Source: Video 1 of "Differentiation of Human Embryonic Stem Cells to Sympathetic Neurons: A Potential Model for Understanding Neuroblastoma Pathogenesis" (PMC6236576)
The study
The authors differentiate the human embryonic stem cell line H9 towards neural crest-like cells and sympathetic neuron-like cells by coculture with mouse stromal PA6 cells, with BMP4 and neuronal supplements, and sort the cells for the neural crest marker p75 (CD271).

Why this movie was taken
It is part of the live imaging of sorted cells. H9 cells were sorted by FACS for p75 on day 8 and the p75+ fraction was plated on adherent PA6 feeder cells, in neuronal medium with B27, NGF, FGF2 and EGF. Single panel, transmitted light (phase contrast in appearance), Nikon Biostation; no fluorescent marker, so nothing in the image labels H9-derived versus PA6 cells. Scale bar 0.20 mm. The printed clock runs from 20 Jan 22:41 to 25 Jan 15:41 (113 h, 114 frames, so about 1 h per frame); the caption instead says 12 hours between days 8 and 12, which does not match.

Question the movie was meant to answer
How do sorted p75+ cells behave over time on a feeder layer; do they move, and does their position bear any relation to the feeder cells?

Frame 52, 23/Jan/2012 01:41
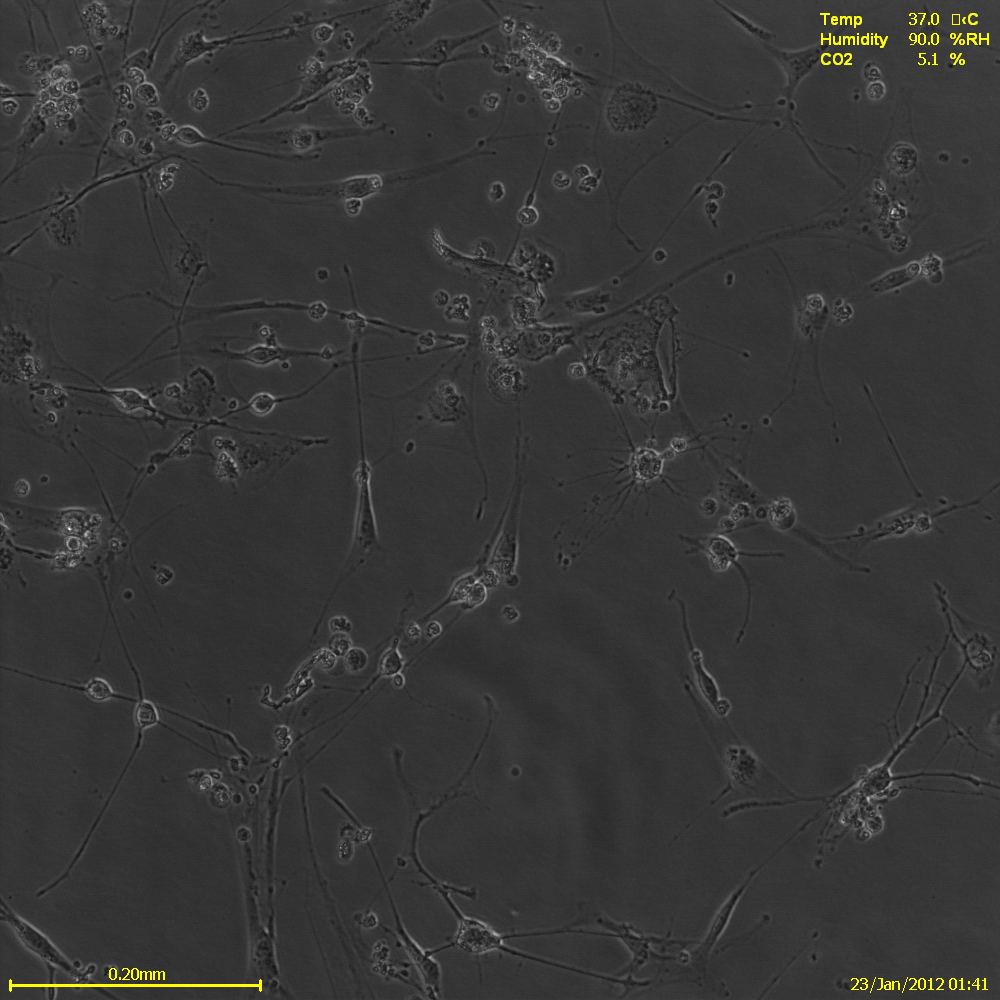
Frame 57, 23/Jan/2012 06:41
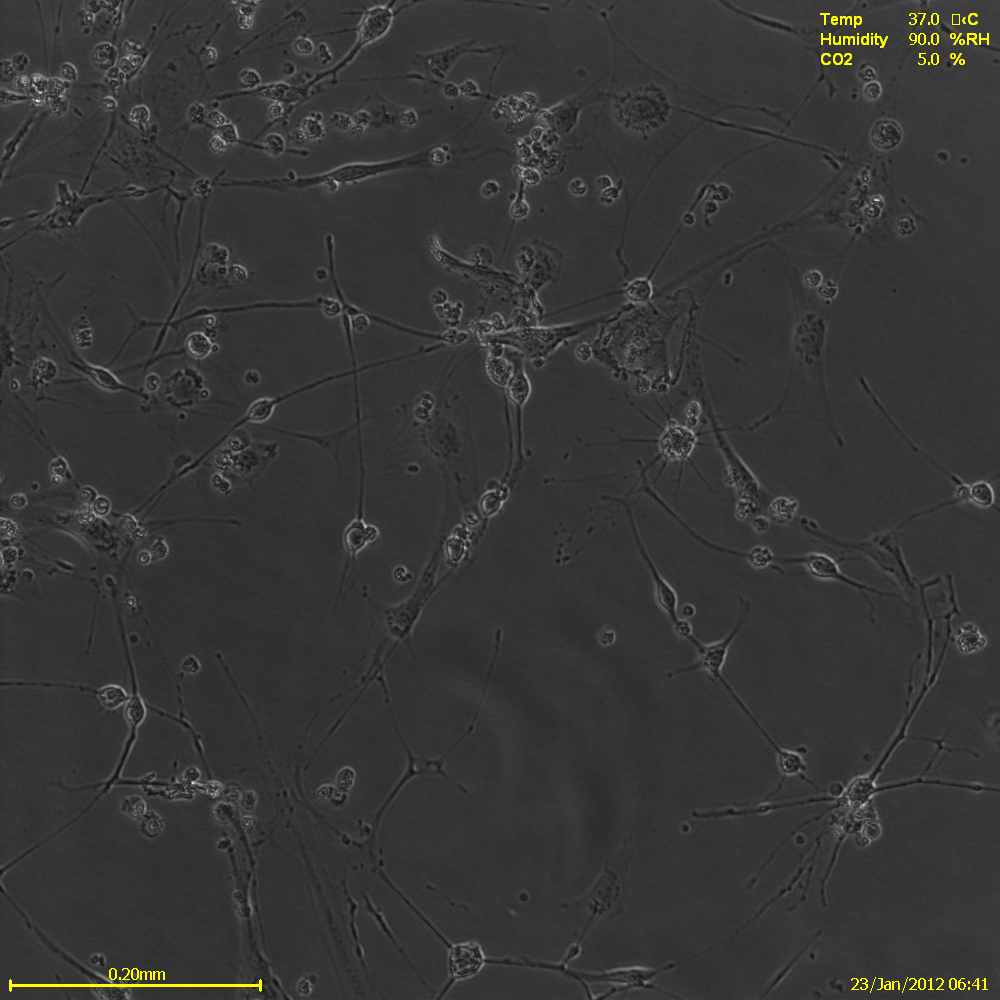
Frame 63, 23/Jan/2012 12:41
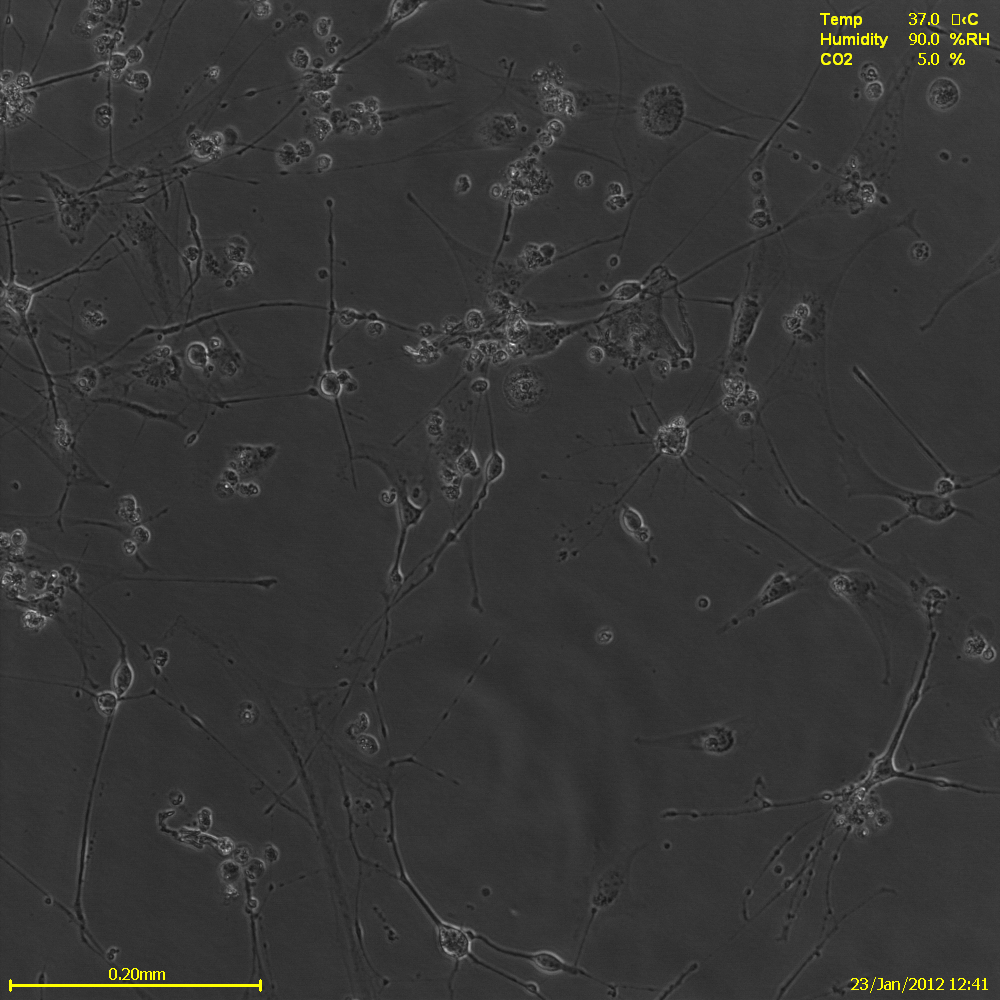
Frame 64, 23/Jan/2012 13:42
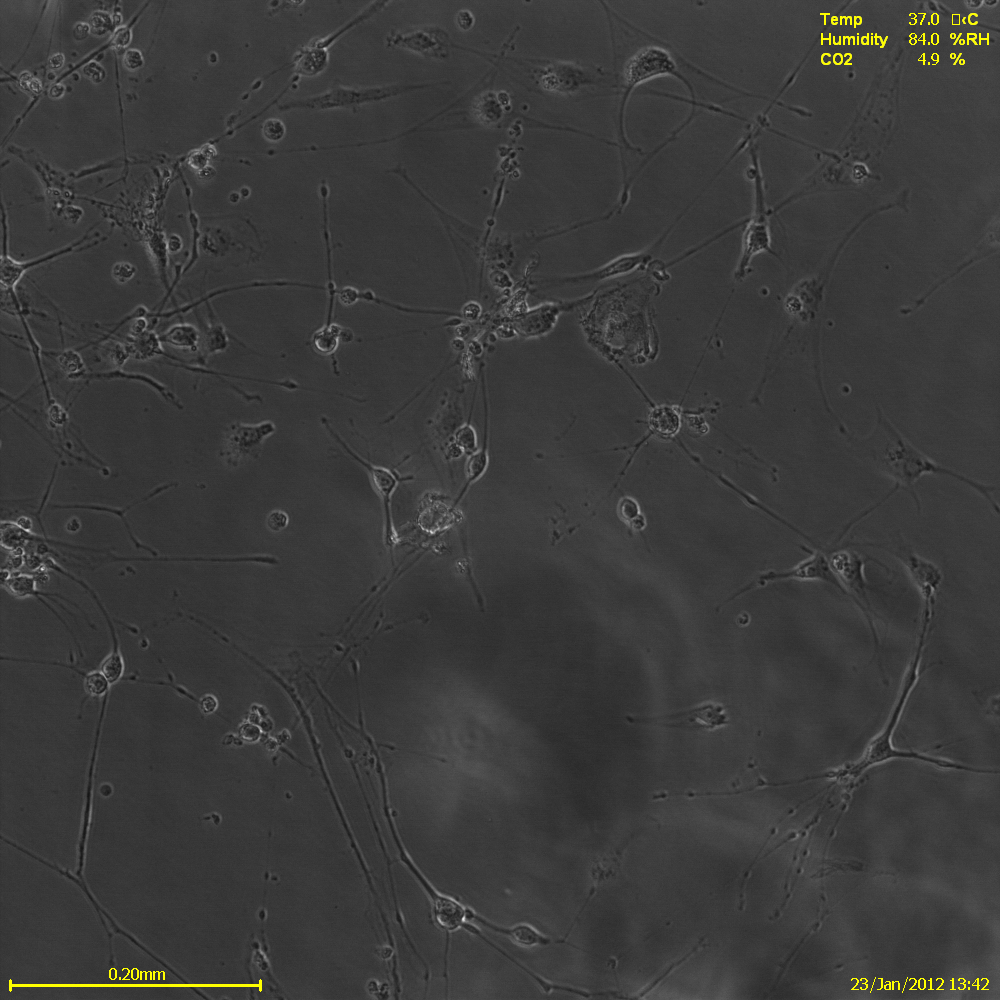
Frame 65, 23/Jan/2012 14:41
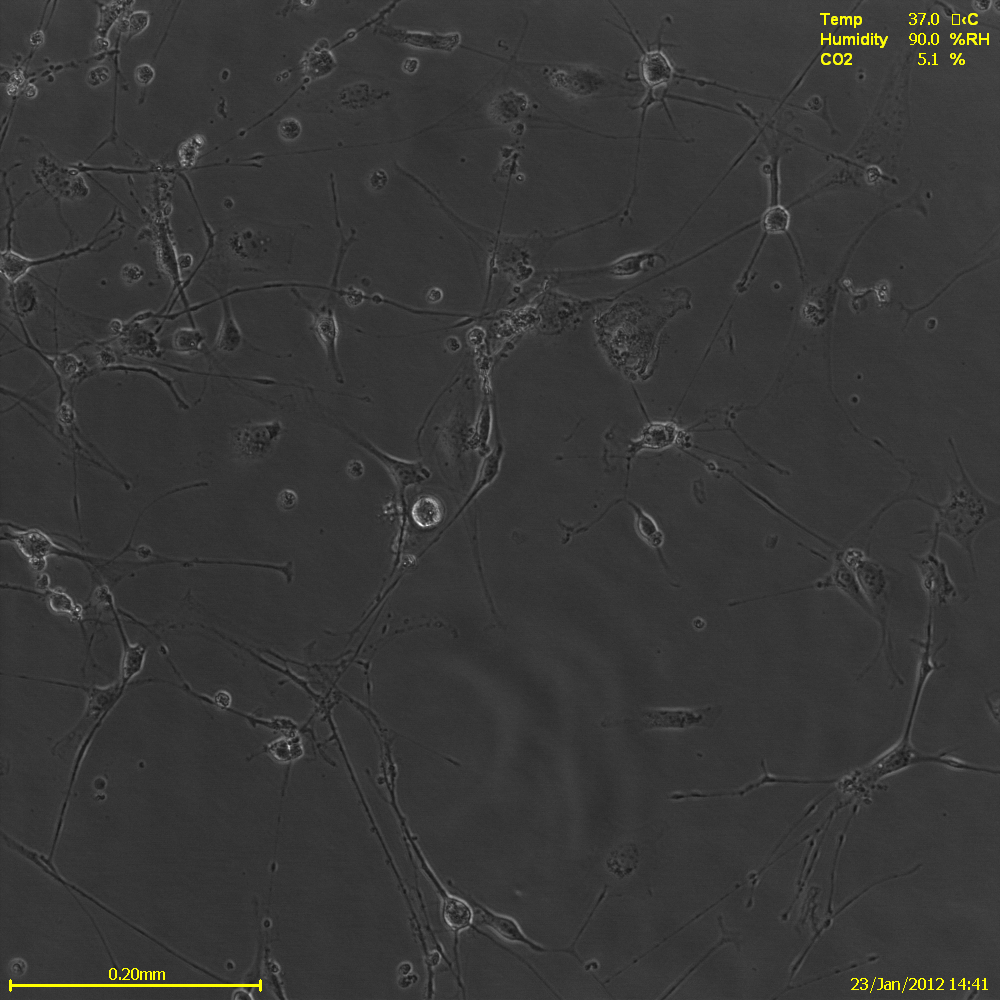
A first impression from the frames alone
About 15 h spent rounded on radial fibres, then re-spreading as one cell: interphase contraction or mitotic slippage. Frames show the broad cell become a sphere on radiating fibres by 23 Jan 00:41, stay single, begin to elongate at 14:41 and lie flat by 16:41. Ordinary mitosis in cultured cells is known to take about an hour, and reversible contraction is known in interphase cells. My notes treated the lack of division as evidence against mitosis. However, a cell arrested in mitosis can also exit without dividing (slippage) and re-spread as one, often multinucleate or polyploid, cell. The movie does not separate these. Slippage would mean the culture or the feeder treatment disturbs division. Contraction would mean these cells can lose and rebuild their adhesions over half a day.

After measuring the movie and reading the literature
Balled-up cell flattened after the culture was disturbed
A flat cell balled up for about 15 hours and flattened again just after someone apparently changed the culture medium; four other cells followed by eye did the same, so it was probably reacting to its surroundings rather than failing to divide, although its chromosomes were never seen.

Two things cannot be tested here. Chromosomes were not imaged, so slippage cannot be excluded in this one cell, and there is no undisturbed well, so cause cannot be proved.

The first reader saw the cell correctly. It is flat until 22 Jan 22:41, begins to retract an hour later, and by 00:41 is a sphere on branched fibres. It stays single and round to 13:42, elongates at 14:41 and is flat by 16:41. Its bright halo goes from 53-88 to roughly 280-420 square micrometres and back to 53.

The two explanations offered missed an event. Between frames 63 and 64 someone apparently opened the chamber: humidity reads 84%, the clock slips a minute, the background is cloudy, the field jumps about 21 pixels and debris disappears. The paper changed media every two days, so a medium change is likely, though it records none here. The cell starts spreading in the next frame.

Four more contracted cells were followed by eye. All five flattened within about six hours of the event. Two of the five had begun to contract in the same hourly interval, roughly 400 micrometres apart, and two contracted into triangular or branched bodies unlike a dividing cell. A likely ordinary division elsewhere took about two frames. Shared timing with such neighbours makes arrested division improbable; I put reversible contraction at about 90% and slippage at 6%.

Several results limit the claim about the trigger, which I put at 75%. The five were not a complete sample. At least two round cells near the top did not flatten by frame 69, and another cell rounded some hours after the event. The lower-right cell contracted again only about 14 hours after it and then stayed round for about 35 hours, which argues against simple ageing of the medium. Field brightness fell 29.5% in the six hours after the wash-off, against 24.1% at most elsewhere, a modest margin. A neighbour showed two nuclei after flattening, perhaps already present before.

What in the intervention mattered, fresh factors, pH, shear, temperature or dibutyryl cAMP removal, is untested. Interphase rounding on retraction fibres is known after adhesion loss, and slippage is known after antimitotic drugs. The paper reports neither the rounding nor the intervention. The finding is largely ordinary; its use is as a warning that movement measured across these four days may span a disturbance of the culture.

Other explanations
1. Mitotic arrest then slippage in the target (about 6%). For: sphere on retraction fibres, one cell in and one out, 15 h; chromatin unseen, so not excluded. Against: no antimitotic drug described; 2 neighbours on nearly the same schedule have non-mitotic shapes; no obvious multinucleation at 67-70, though the view is poor. The bottom cell shows two nuclei at 72-77, which speaks for slippage on its face; two lobes seem present at 43-46, but overlap of two cells is possible, so this is unresolved.
2. Sphere left or died and another cell spread there (about 3%). Against: hourly continuity. The 63-64 shift is the gap.
3. Artefact of focus, wash-off or stage shift (about 1% for the target). Wash-off does explain part of the field drop at 64.
On the trigger, separately:
4. Chance coincidence or spontaneous re-spreading (about 25%). For: some cells stayed round or rounded afterwards, and the cells were hand-picked. Against: 5 of 5 followed cells within about 6 h.
5. Which component acted (fresh factors, pH, shear, temperature, dbcAMP removal): untested. Methods withdraw dbcAMP after day 10, but the medium listed for sorted cells lacks it, and at least 1 cell contracted again later.

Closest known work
Nearest, PMC10165398 (opened in passages): interphase HeLa cells round actively after partial loss of adhesion, leave retraction fibres and superficially resemble mitotic cells; rounded cells remain able to re-spread. Same: interphase rounding on fibres and ability to re-spread. Differs: Accutase or EDTA, minutes, re-spreading after transfer to a substrate. What is left as new: half-day rounding and re-spreading in place, around an apparent medium change, in 1 target and 4 companion cells.
PMC2834648 (opened in passages): slippage after drug-induced arrest in non-cancer cells, with fragmented nuclei. Same: long arrest, then exit. Differs: needs a microtubule drug; chromatin imaged.
Not opened (search openings only): PMC4388338, FGF2 instability; PMC3006339 and PMC7098889, slippage.
No paper found on PA6 or similar feeders rounding for hours and flattening after feeding; the searches match titles and abstracts only.

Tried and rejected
Whole-frame registration is unreliable in ordinary frames (jitter to about 5 px at 56-62); used only for the 20 px jump. The texture-area measure merged with neighbours and was dropped. Dips at 18 (exposure) and 34-35 (focus) are not read as biology. The one-step drop at 64 is not counted as flattening. A bright sphere that flattens at 69-73 was dropped: it first appears as a ragged body in the disturbed frame and may have landed there. My first draft counted the sphere of frames 79-114 as another cell; by position it is the lower-right cell of a check, so it is now one cell contracting twice. The first draft also left out the round cells that did not flatten and the cell that rounded afterwards; the trigger probability is lowered from 85% to 75% for them. Two nuclei in the bottom cell are unresolved, not evidence either way.

